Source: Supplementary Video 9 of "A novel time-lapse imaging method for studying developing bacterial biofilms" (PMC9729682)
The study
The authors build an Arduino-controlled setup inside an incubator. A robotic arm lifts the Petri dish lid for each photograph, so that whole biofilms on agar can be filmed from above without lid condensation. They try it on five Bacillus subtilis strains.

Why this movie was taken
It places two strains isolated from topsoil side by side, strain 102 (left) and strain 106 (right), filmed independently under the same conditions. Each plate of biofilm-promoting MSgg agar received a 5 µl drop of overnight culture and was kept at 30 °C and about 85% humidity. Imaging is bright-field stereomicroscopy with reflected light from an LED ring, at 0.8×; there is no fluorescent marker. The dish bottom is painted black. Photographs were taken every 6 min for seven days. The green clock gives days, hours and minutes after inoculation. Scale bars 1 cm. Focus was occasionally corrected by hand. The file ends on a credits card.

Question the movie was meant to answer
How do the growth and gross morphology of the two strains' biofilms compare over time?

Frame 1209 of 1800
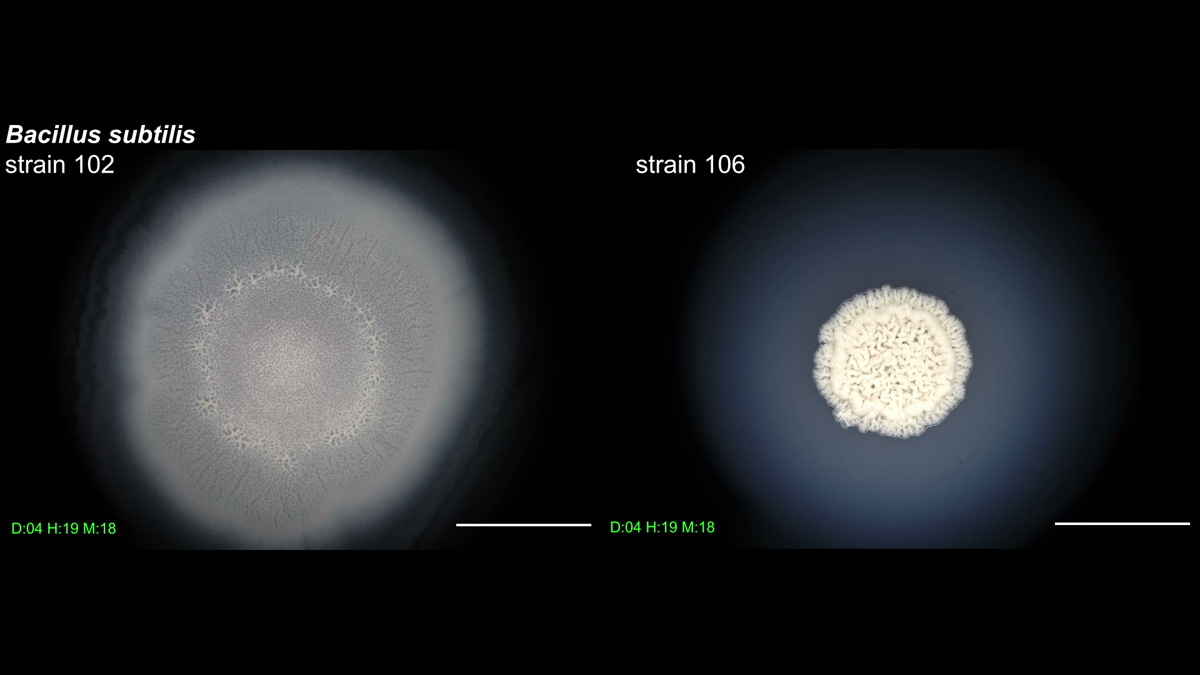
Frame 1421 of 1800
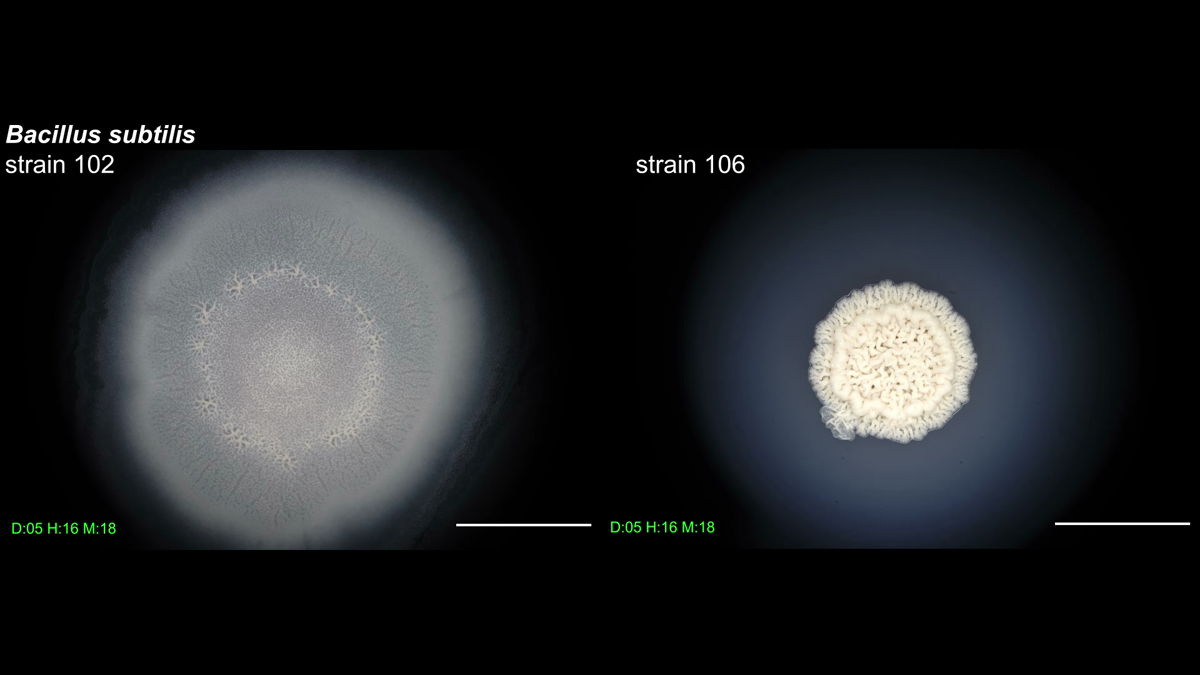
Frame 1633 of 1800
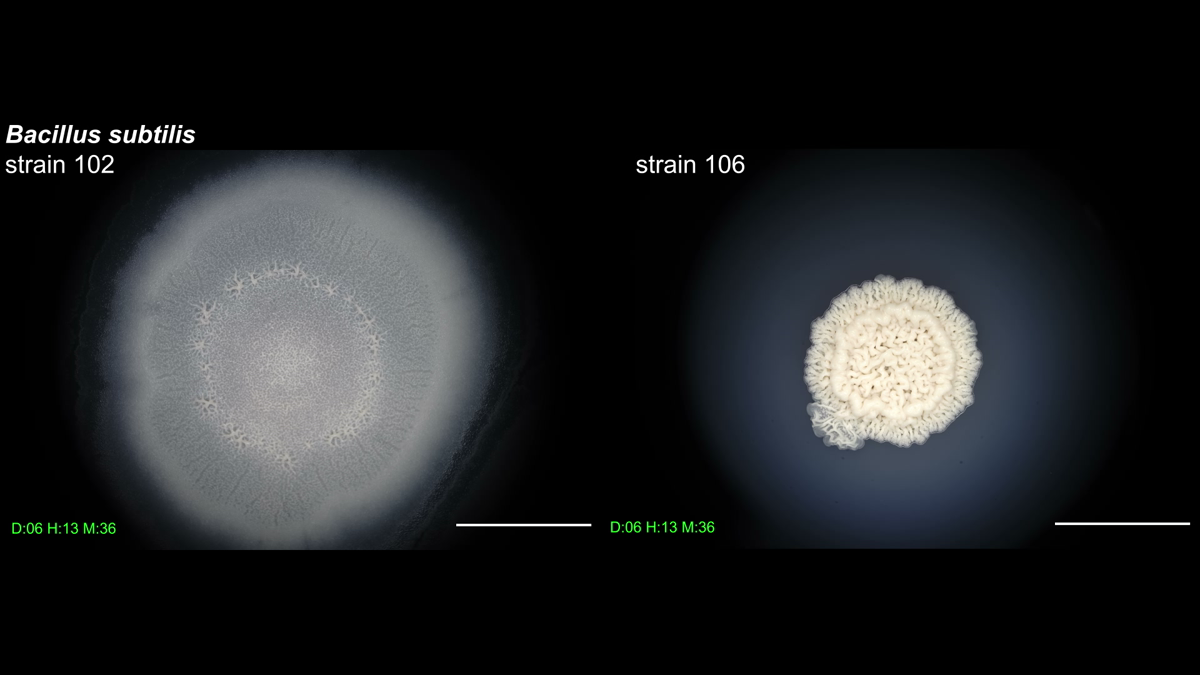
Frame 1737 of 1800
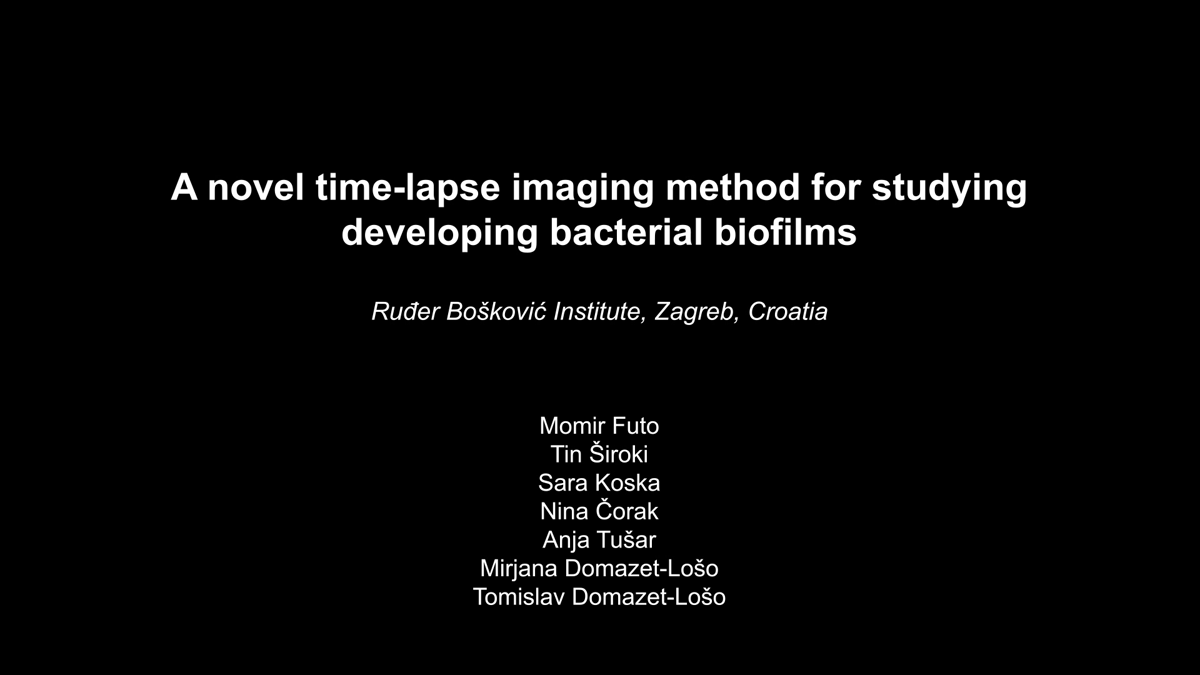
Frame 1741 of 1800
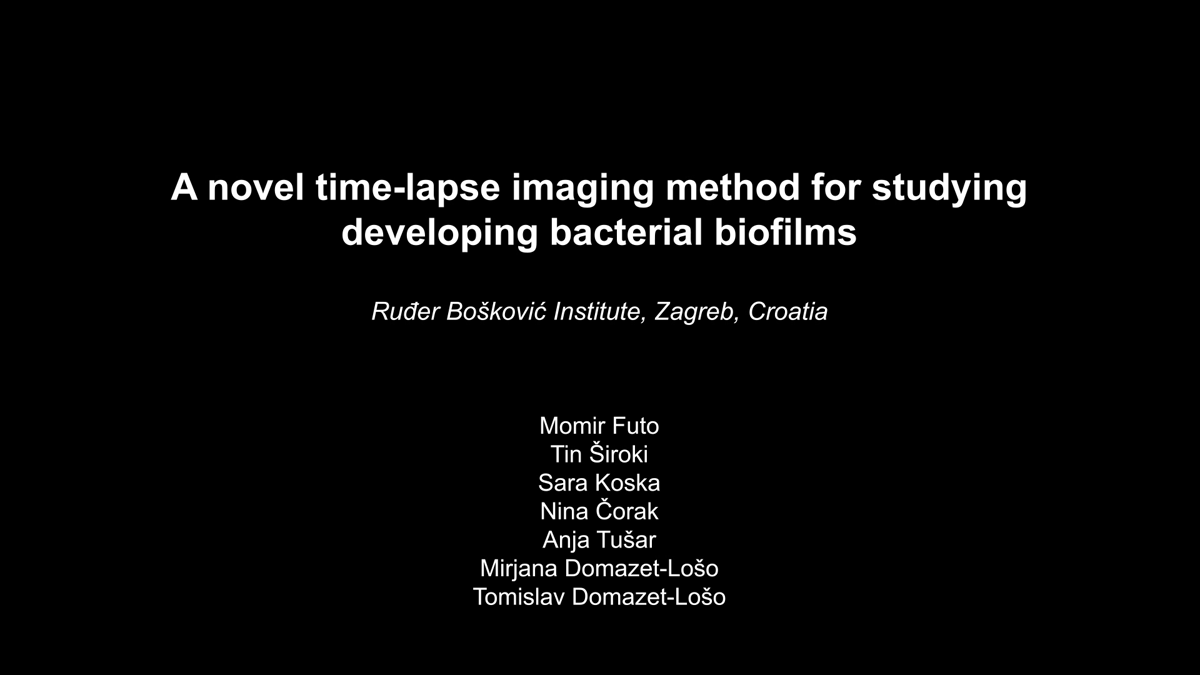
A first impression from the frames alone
A translucent sector emerges late and outgrows the rest of the rim. Seen: from about 106 h a small translucent patch appears at the collar. It fans out with a sharp border, reaches about 3.3 mm across by 136 h and about 6 mm by the end, and its front advances roughly two to four times as far as the neighbouring collar. Known: edge outgrowths in other B. subtilis colonies have carried mutations in motility or biofilm regulators (notes, PMC13228054). Inference: a clone with less matrix, fewer spores or lower cell density is trading thickness for edge advance. The sustained, widening growth argues against a passive wet spot, but a contaminant or a stable phenotypic switch is not excluded.

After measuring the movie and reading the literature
Late fast-spreading lobe breaks from a biofilm's rim
In the one filmed biofilm of this soil bacterium, one spot on the rim began about four days in to spread two to four times faster than the rest, outward and sideways, leaving a widening wedge that may be the offspring of one changed cell, although no cells were sampled to test that.

No cells were sampled, so whether the lobe is an inherited variant, a contaminant or a physical escape of the front cannot be settled from the film. What follows is one event in one biofilm.

Strain 106 builds a small, thick, wrinkled disc whose rim creeps outward. Until about 100 h the lower-left stretch moved like the rest (18 against 17 µm/h). From 120 h it moved at 36-41 µm/h against about 13. In 15 h windows the ratio ranged from 2.0 to 3.6, so the lead is persistent but the speed is not steady. Of 12 other bulges and 13 other notches present at 94 h, none took off. The plate did not drift. The arc grew to 3.1 mm at 136 h and 5.4 mm at the end.

Two measurements go beyond the first reading. Run backwards, the two flanks meet at one angle (132-134°) in all 12 analysis settings, at 90-100 h; simulated wedges show that this dates the start several hours late. A small pointed tooth is visible there by eye at 92 h, although a peak finder did not pick it out, and the lobe first shows as two bulges. Second, each flank widens by 0.30-0.41 degrees per hour. An edge that is equally fast in all directions should give 0.32-0.36, and a simulated one measured in the same way gives 0.35-0.37. The fast state therefore travels with the lobe's edge. That argues against a fixed wet patch or a sliding flap, but a self-sustaining, non-heritable escape would look the same.

The idea that the lobe trades matrix or thickness for speed is not shown. At equal age its mean brightness is close to the normal rim's, and it wrinkles strongly; the panels between ridges are darker, and the test lacks a clean thin-film control. Much of its clarity is the broad young margin of a fast edge.

My best explanation is a heritable spreading variant (about 60%, inferred), ahead of non-heritable escape (22%) and contamination (13%).

The paper shows the lobe in Fig. 6 at 168 h without mentioning it, and notes an unexplained 'secondary growth' in strain 108. Neither supplementary text adds anything. Mutant outgrowths on B. subtilis macrocolonies are known (PMC13228054); what is left as new is one tracked, late case in an unengineered isolate on MSgg. The strain 108 movie (three replicates) shows none, but ends at three days.

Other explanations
1. Non-heritable local escape of the front, or a local agar or moisture patch (about 22%). For: begins at an irregular spot, as two bulges; same geometry if self-sustaining. Against a fixed patch: the lobe gained up to 2.6 mm over new agar and widened both ways; no wet halo seen. Against simple roughness: 0 of 25 other bulges and notches took off.
2. Contaminant landing on the rim (about 13%). For: lid opened every 6 min and the authors admit occasional contamination. Against: wrinkled cream growth continuous with the collar; R-B 6-12 against 5-15 at matched ages over 12 h. Not excluded.
3. Two variants side by side (about 3%). Against: one convergence angle in 12 of 12 fits (131.6-134.0°), assuming constant flank speed.
4. Liquid-lifted flap (about 2%). Against: about 60 h of continued advance, flank overtaking and new ridges.
5. Drift, focus or display (under 1%). Against: drift at most 0.5 px; present at all thresholds.

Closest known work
Nearest: PMC13228054 (passages opened). B. subtilis macrocolonies on LB, 30 °C, 48 h, gave peripheral outgrowths with stable altered morphology, traced to mutations in regulators such as swrA and comP, in an spsM::kan strain. Same: an edge outgrowth outpacing its parent. Differs: medium, timing, engineered strain with outgrowths absent in its wild type; no front tracking in the passages read. Left as new: one time-resolved late case in an unengineered soil isolate on MSgg, with origin point and flank speed.
PMC6613138 (passages opened): on MSgg at 30 °C, pulcherriminic-acid mutants resemble wild type to 48 h, then keep expanding while wild type stops at about 72 h. Same: medium, late divergence. Differs: whole-colony engineered mutants; our rim does not stop.
PMC6513619 (passages opened): non-fluorescent mutant sectors widen in E. coli colonies; rough agar locally speeds fronts. Supports both the variant and the environmental reading.
PMC10356805 (passages opened): pulcherrimin background.
PMC4258274, PMC6192195, PMC3315454, PMC5493792: found, not opened.

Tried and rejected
First close-up missed the lobe; replaced by a check. My earlier word 'steady' for the lobe's speed failed the window test and is withdrawn. The 93 h date is threshold-dependent (90-100 h) and biased late in simulation. The tooth at the origin is seen by eye, not found by the peak finder. Age-matched brightness has no validated thin-film control: strain 102 was spoilt by vignetting; at young ages blur at the slow rim confounds it. Single-angle speeds on the normal rim reach 28-49 µm/h in short windows, so only medians over a stretch are used. Pigment loss: no clear difference. Searches for tracked sector geometry in B. subtilis on MSgg found none; they match titles and abstracts only.

